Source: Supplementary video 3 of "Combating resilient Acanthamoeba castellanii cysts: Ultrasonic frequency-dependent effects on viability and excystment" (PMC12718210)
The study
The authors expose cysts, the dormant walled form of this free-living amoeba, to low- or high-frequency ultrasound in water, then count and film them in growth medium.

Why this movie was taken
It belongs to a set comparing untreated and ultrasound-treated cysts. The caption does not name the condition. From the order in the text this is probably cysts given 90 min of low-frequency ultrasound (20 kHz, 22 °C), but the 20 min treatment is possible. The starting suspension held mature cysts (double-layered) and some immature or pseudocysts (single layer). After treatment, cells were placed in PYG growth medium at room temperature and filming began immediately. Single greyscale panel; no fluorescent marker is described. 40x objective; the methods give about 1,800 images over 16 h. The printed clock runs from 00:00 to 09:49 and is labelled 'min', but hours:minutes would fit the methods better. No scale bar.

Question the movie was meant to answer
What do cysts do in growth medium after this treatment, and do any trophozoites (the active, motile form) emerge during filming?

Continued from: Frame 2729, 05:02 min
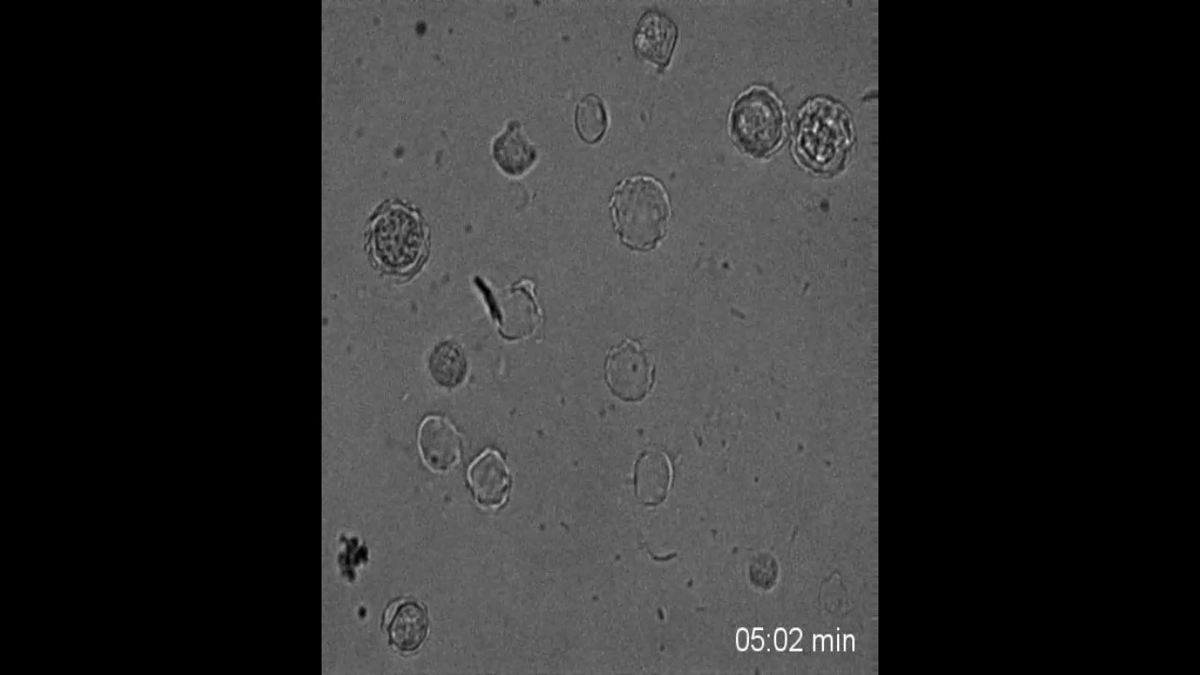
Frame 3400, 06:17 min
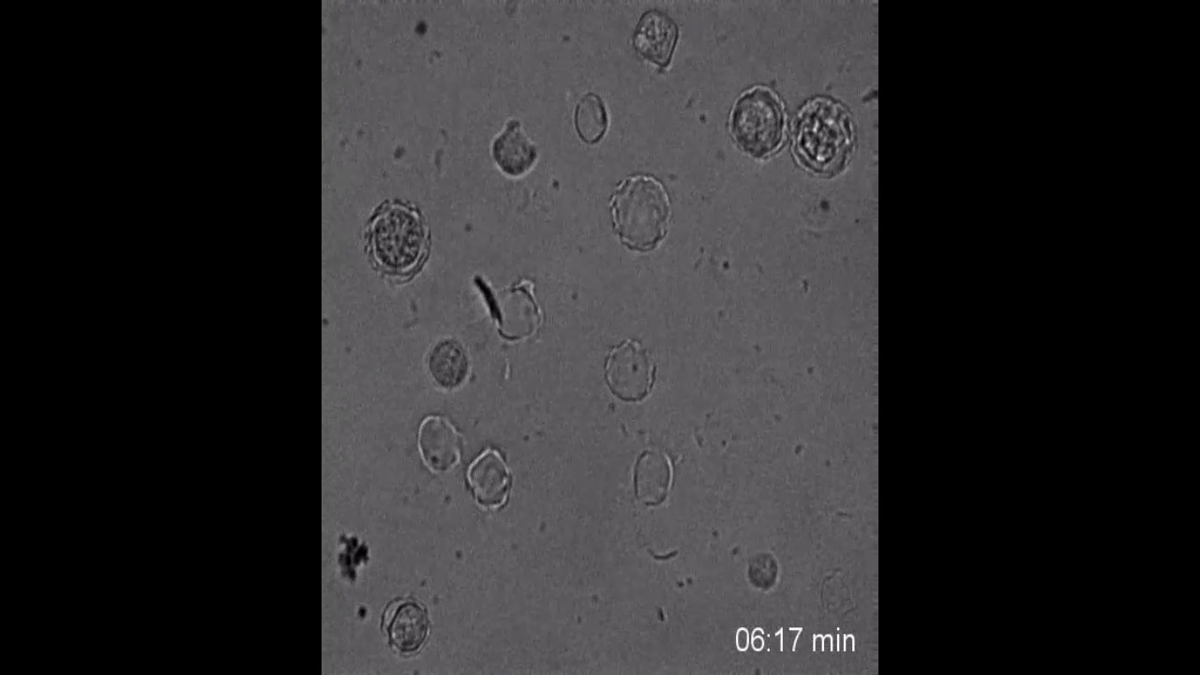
The cysts stay closed through this longer interval, with no step toward excystment. In the neighbouring pair, the left-hand cyst nudges a little closer to its partner but keeps its rounded core and a rim that has not widened, so it is still a rigid body being shifted and not a cell pulling off its wall. Its partner and the solitary dense cyst hold their coarse granules in almost the same places, so the slightly merged look of the solitary cyst's granules in the last note did not build and was probably focus. If the clock reads hours and minutes, over six hours in medium have brought no visible reactivation. Late waking remains possible, and dormant and dead cysts still look alike.

Individual specks come and go, but the amount of settled material barely changes. One speck comes to rest near the pair and then stays, as debris or a bacterium sticking to the glass would, while a short rod below the pair disappears early on. The ghost low in the field keeps its pointed outline and does not travel, which fits a membrane remnant stuck to the glass better than a crawling trophozoite.

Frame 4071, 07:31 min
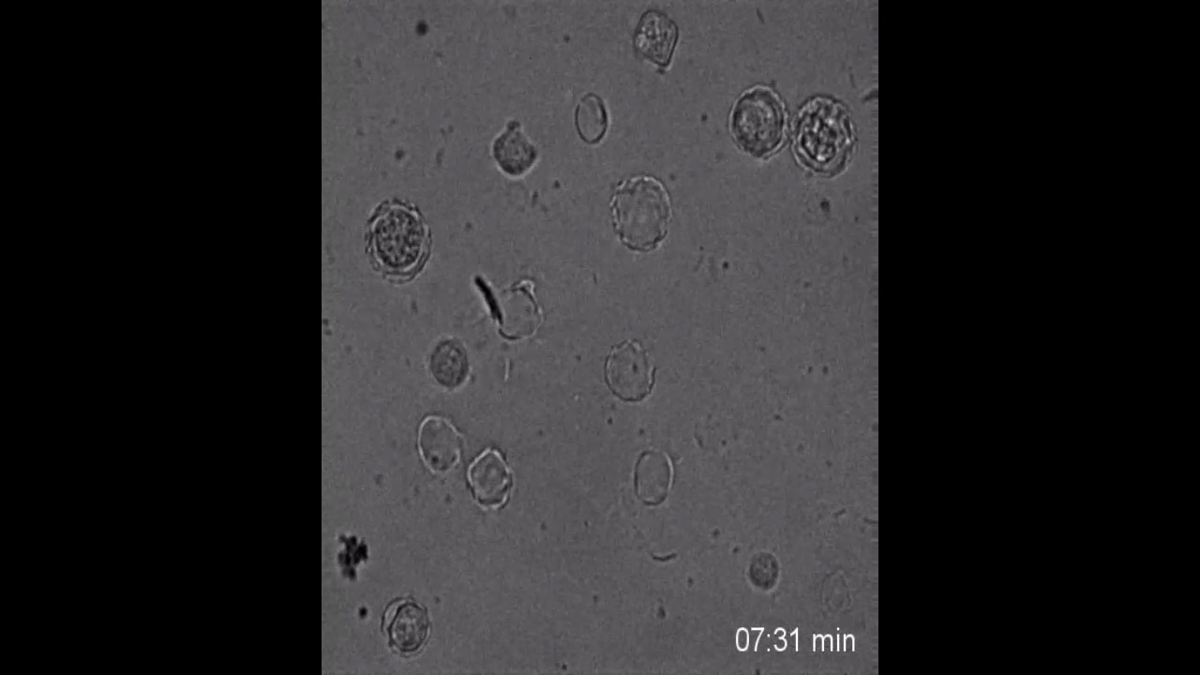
The cysts did not visibly advance: all three dense ones stay closed, with the protoplast filling the same space. The left-hand member of the pair again shows its rounded core a little more clearly, but the rim has not widened, so this still does not indicate retraction.

The small granular bodies are informative through their stillness. The round one near the pale pair and the knobbed one keep their outline and much of their internal texture. In other work, trophozoites on glass crawl about 12 µm, roughly a cell length, each minute for hours (PMC8398851), so these bodies are unlikely to be active trophozoites if the clock reads hours and minutes. They also neither swell nor burst, which fits thin-walled immature cysts or dead, shrunken cells with stiffened contents; no stain here separates the two.

Short rods appear in new places in the medium while other specks vanish, and the number in motion stays about level, so there is no sign of a bloom. Specks stuck to the glass do increase, by about a sixth, which is slow deposition of debris, bacteria or both.

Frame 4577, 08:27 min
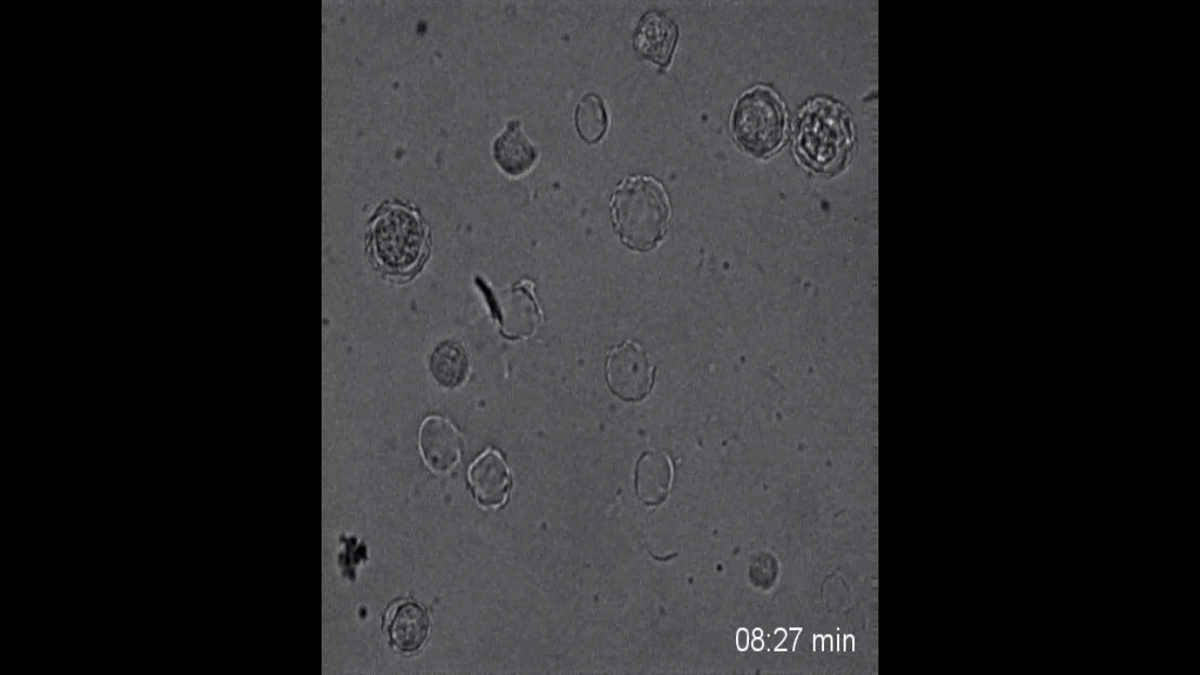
The cysts did not visibly advance. All three dense ones stay closed, and the solitary cyst keeps almost every granule cluster in place against its endocyst. If the clock reads hours and minutes, more than eight hours in medium have produced no trophozoite, which fits either deep dormancy or death inside an intact wall.

The lowest walled cell is worth a check, because its granular body sits off-centre, leaving a crescent of space under the outer wall on one side. That could suggest a protoplast pulling away before excystment, but the space does not widen and the body does not turn or push out. It is more likely a fixed separation of wall layers, or a shrunken cell.

A dark speck settles near the lowest small granular body partway through and stays, probably stuck to the glass, while several rods elsewhere disappear. The granular body does not reach for it, so there is no sign of feeding.

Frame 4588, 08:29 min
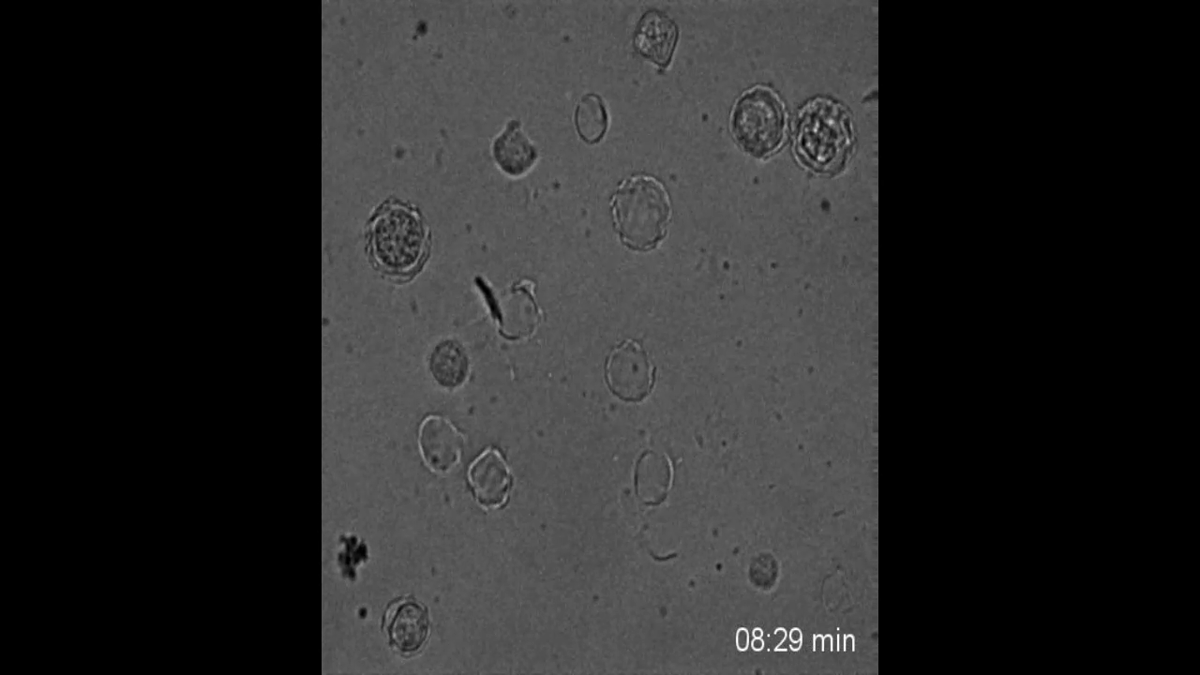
The cysts did not visibly advance over this very short interval. All three dense ones stay closed, and the round granular body above the pale pair keeps its outline and sends out no projection.

What moves is thin and free of any cell. A fine thread below the gapped shell swings slightly, and a fainter strand shows between the dark bar and the round granular body. A trophozoite's acanthopodia, its spiny projections, could look this slender, but they arise from a spread, granular cell, and none is here. The threads are more probably wall or membrane strands from broken cysts, or a filament of bacteria, stirred by Brownian motion or weak currents.

The ghost low in the field keeps its pointed top and its place. An outline this stable, with no travel and nothing granular inside, supports a membrane or wall remnant lying on the glass.

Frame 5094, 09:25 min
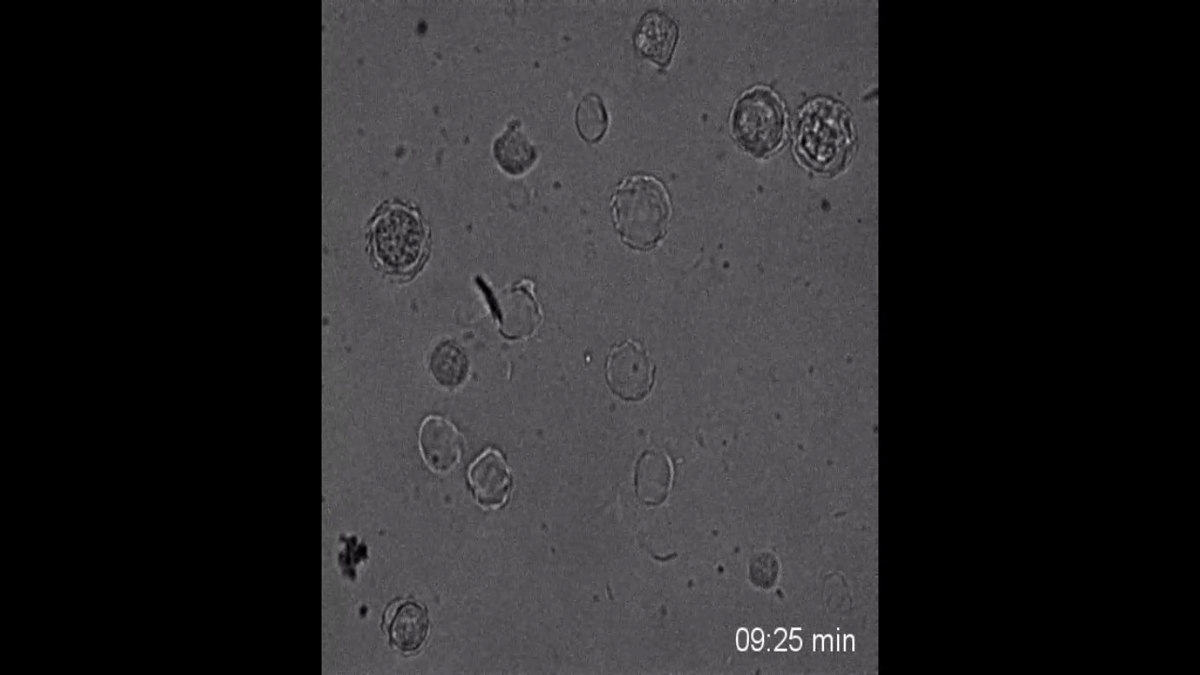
The cysts still make no move toward excystment. All three dense ones stay closed, with their granular protoplasts filling the endocyst, and the lowest walled cell keeps the same off-centre body and crescent of space. That supports a fixed separation of wall layers or a shrunken cell, not progressive retraction. If the clock reads hours and minutes, over nine hours in medium have yielded no trophozoite, but late waking remains possible.

Loose material keeps collecting around the cells. The faint, empty ring below the knobbed body, in place since early in the movie, gains a dark speck at its edge; the body's outline and knob are unchanged, so it is not shedding anything. The ring behaves as a membrane vesicle or wall remnant stuck to the glass. A small refractile particle stops near the central pale shell late on, and another speck comes to lie beside the lowest granular body, which does not respond. The thread below the gapped shell swings but stays in place, as if tethered at one end.

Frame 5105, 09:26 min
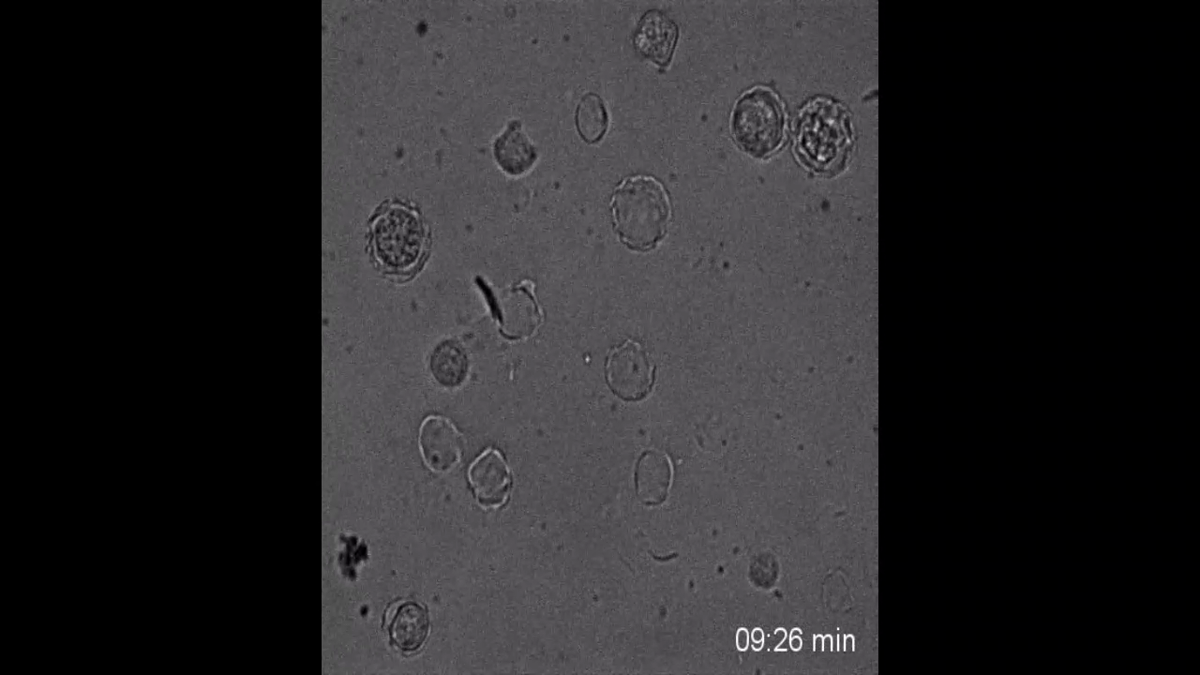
The cysts did not visibly advance over this very short interval. All three dense ones stay closed. The solitary cyst's granules look slightly more merged, but its protoplast still fills the endocyst and the layered ectocyst is unbroken. The same look appeared earlier and did not build, so a small focus change is again likelier than cytoplasm starting to stir, though one step cannot exclude it.

The empty ring below the knobbed body keeps its faint outline with a speck at its edge, as a thin membrane or wall remnant would, while the knobbed body itself is unchanged. The thread below the gapped shell swings slightly again, and the low ghost stays where it was, as cell-free remnants would. No trophozoite has emerged.

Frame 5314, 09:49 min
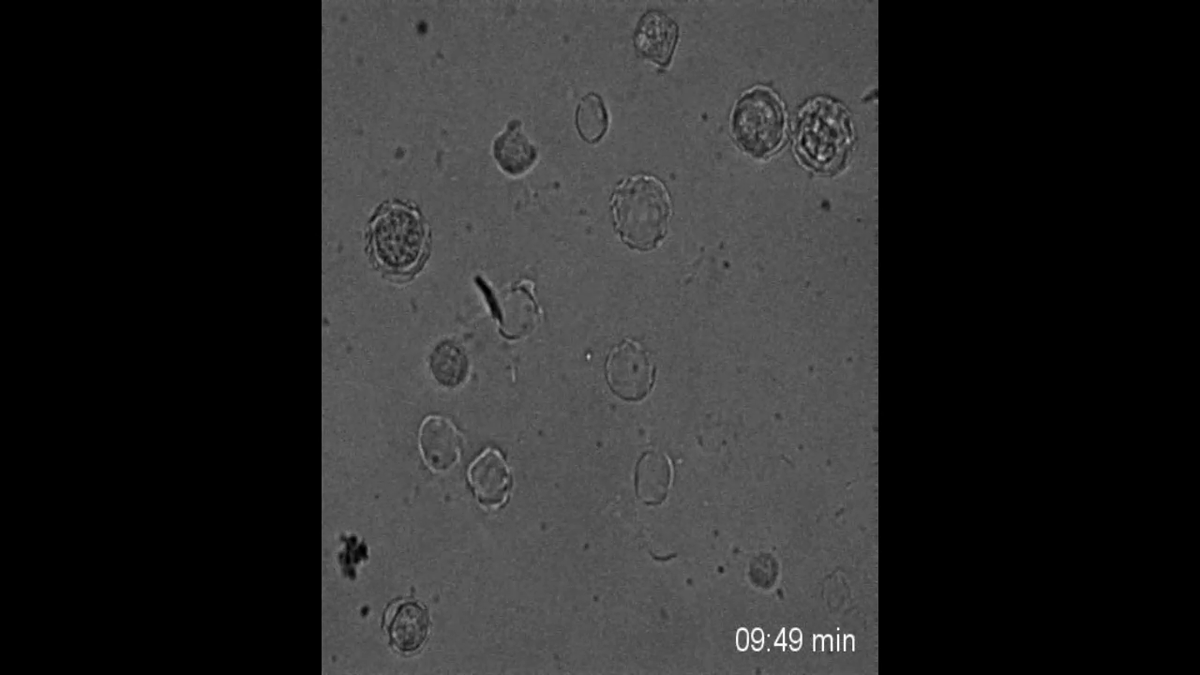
The cysts reach the end of the movie without excystment. All three dense ones stay closed, and the solitary cyst keeps its granule clusters in place against the endocyst, so the slightly merged look in the last note did not build into stirring cytoplasm. The small granular bodies still neither spread nor crawl. Below the knobbed body, the faint empty ring is still in place with specks around it, which fits a stuck membrane or wall remnant. The thread below the gapped shell also stays in place.

Within this field, then, no trophozoite emerges in growth medium, and none crawls through. If the clock reads hours and minutes, that is nearly ten hours; if the methods' 16 h applies, it is longer. Either is too early to exclude late waking, because in other work cysts in PYG medium in plain air show only minimal excystment on day 2 (PMC12502773). The empty shells were already there at the start, so whatever emptied them came before filming. Ultrasound is one candidate and earlier excystment another, and the intact cysts could be dormant or dead. Telling these apart needs a viability stain or longer culture, and blaming ultrasound needs untreated cysts for comparison.

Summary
An Acanthamoeba cyst protects a dormant cell inside an outer ectocyst and inner endocyst. In other work, nutrients prompt the cell to open a plugged pore and crawl out through it, over many hours to days (PMC11945136, PMC12502773). Here the population was already mixed at 00:00: three dense, double-walled cysts, two smaller filled walled cells, several pale shells, one of them gapped, and small granular bodies. The shells were emptied before filming, by cavitation or by earlier excystment.

No cell visibly woke afterward. Between 00:00 and 02:02 the left-hand cyst of the neighbouring pair shifted toward its partner in two small steps and showed a rounded core, but its rim did not keep widening, so it probably tilted. Through 05:01 and 08:27 the dense cysts stayed closed with nearly fixed granules, and the shells neither refilled nor collapsed. Most change was deposition: specks at rest roughly doubled by 01:01 and nearly tripled by the end, a crescent, a ring and other thin remnants settled early and stayed, and a thread arrived just before 05:01. Short rods came and went without a clear rise in the number moving. At 09:49 the granular bodies still had not spread or crawled.

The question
After this treatment, the cysts in this field stay closed or empty in growth medium, and no trophozoite emerges or crawls through. The movie shows that clearly for its own duration: 00:00, 05:01 and 09:49 contain the same walled cells and shells, with no plug opening, sustained retraction or crawling cell. Trophozoites are unmistakable elsewhere in the same set: in Supplementary video 5, which carries the same 09:49 clock, spread granular cells cross the field, typically moving about half a cyst diameter per clock unit. With trophozoites crawling about 12 µm per minute in other work (PMC8398851), that makes each clock unit about a minute, not a second, so the printed clock is probably hours and minutes. The exact scale is uncertain, because Supplementary video 4 has the same number of frames but a clock three times faster.

It answers the wider question only partly. Roughly ten to sixteen hours is early, since cysts in PYG in plain air showed only minimal excystment on day 2 in other work, and dormant and dead cysts look alike. The field is small and the treatment is not named. The crawling cells filmed in video 5 come in from outside its view, and its treatment is not named either, so it is not a matched control. The movie therefore cannot show that ultrasound killed the closed cysts or delayed their waking.

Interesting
1. The dense cysts keep individual granule clusters in place from 02:02 to 09:49. Their cytoplasm may be dormant and immobile, or dead and fixed inside an intact wall. I am confident of the stillness but not its cause. Faster imaging, a viability stain and longer culture of the same cysts would test it.

2. Small granular bodies without an obvious thick wall, including the knobbed one, neither burst, spread nor move. They could be immature cysts, or dead cells or contents expelled by cavitation. I am fairly sure they are not active trophozoites. Cellulose and membrane-integrity stains, with imaging before and after sonication, would identify them.

3. Some empty shells are large and wrinkled, others smaller and smooth. Ultrasound may strip ectocyst from endocyst, or the smooth ones may be single-layered immature cysts. Pale shells also lie in the other movies of the set at their start, so emptiness alone does not mark this treatment. This is a tentative reading. Layer-specific antibodies or electron microscopy, compared with untreated and purified mature cysts, would separate these possibilities.

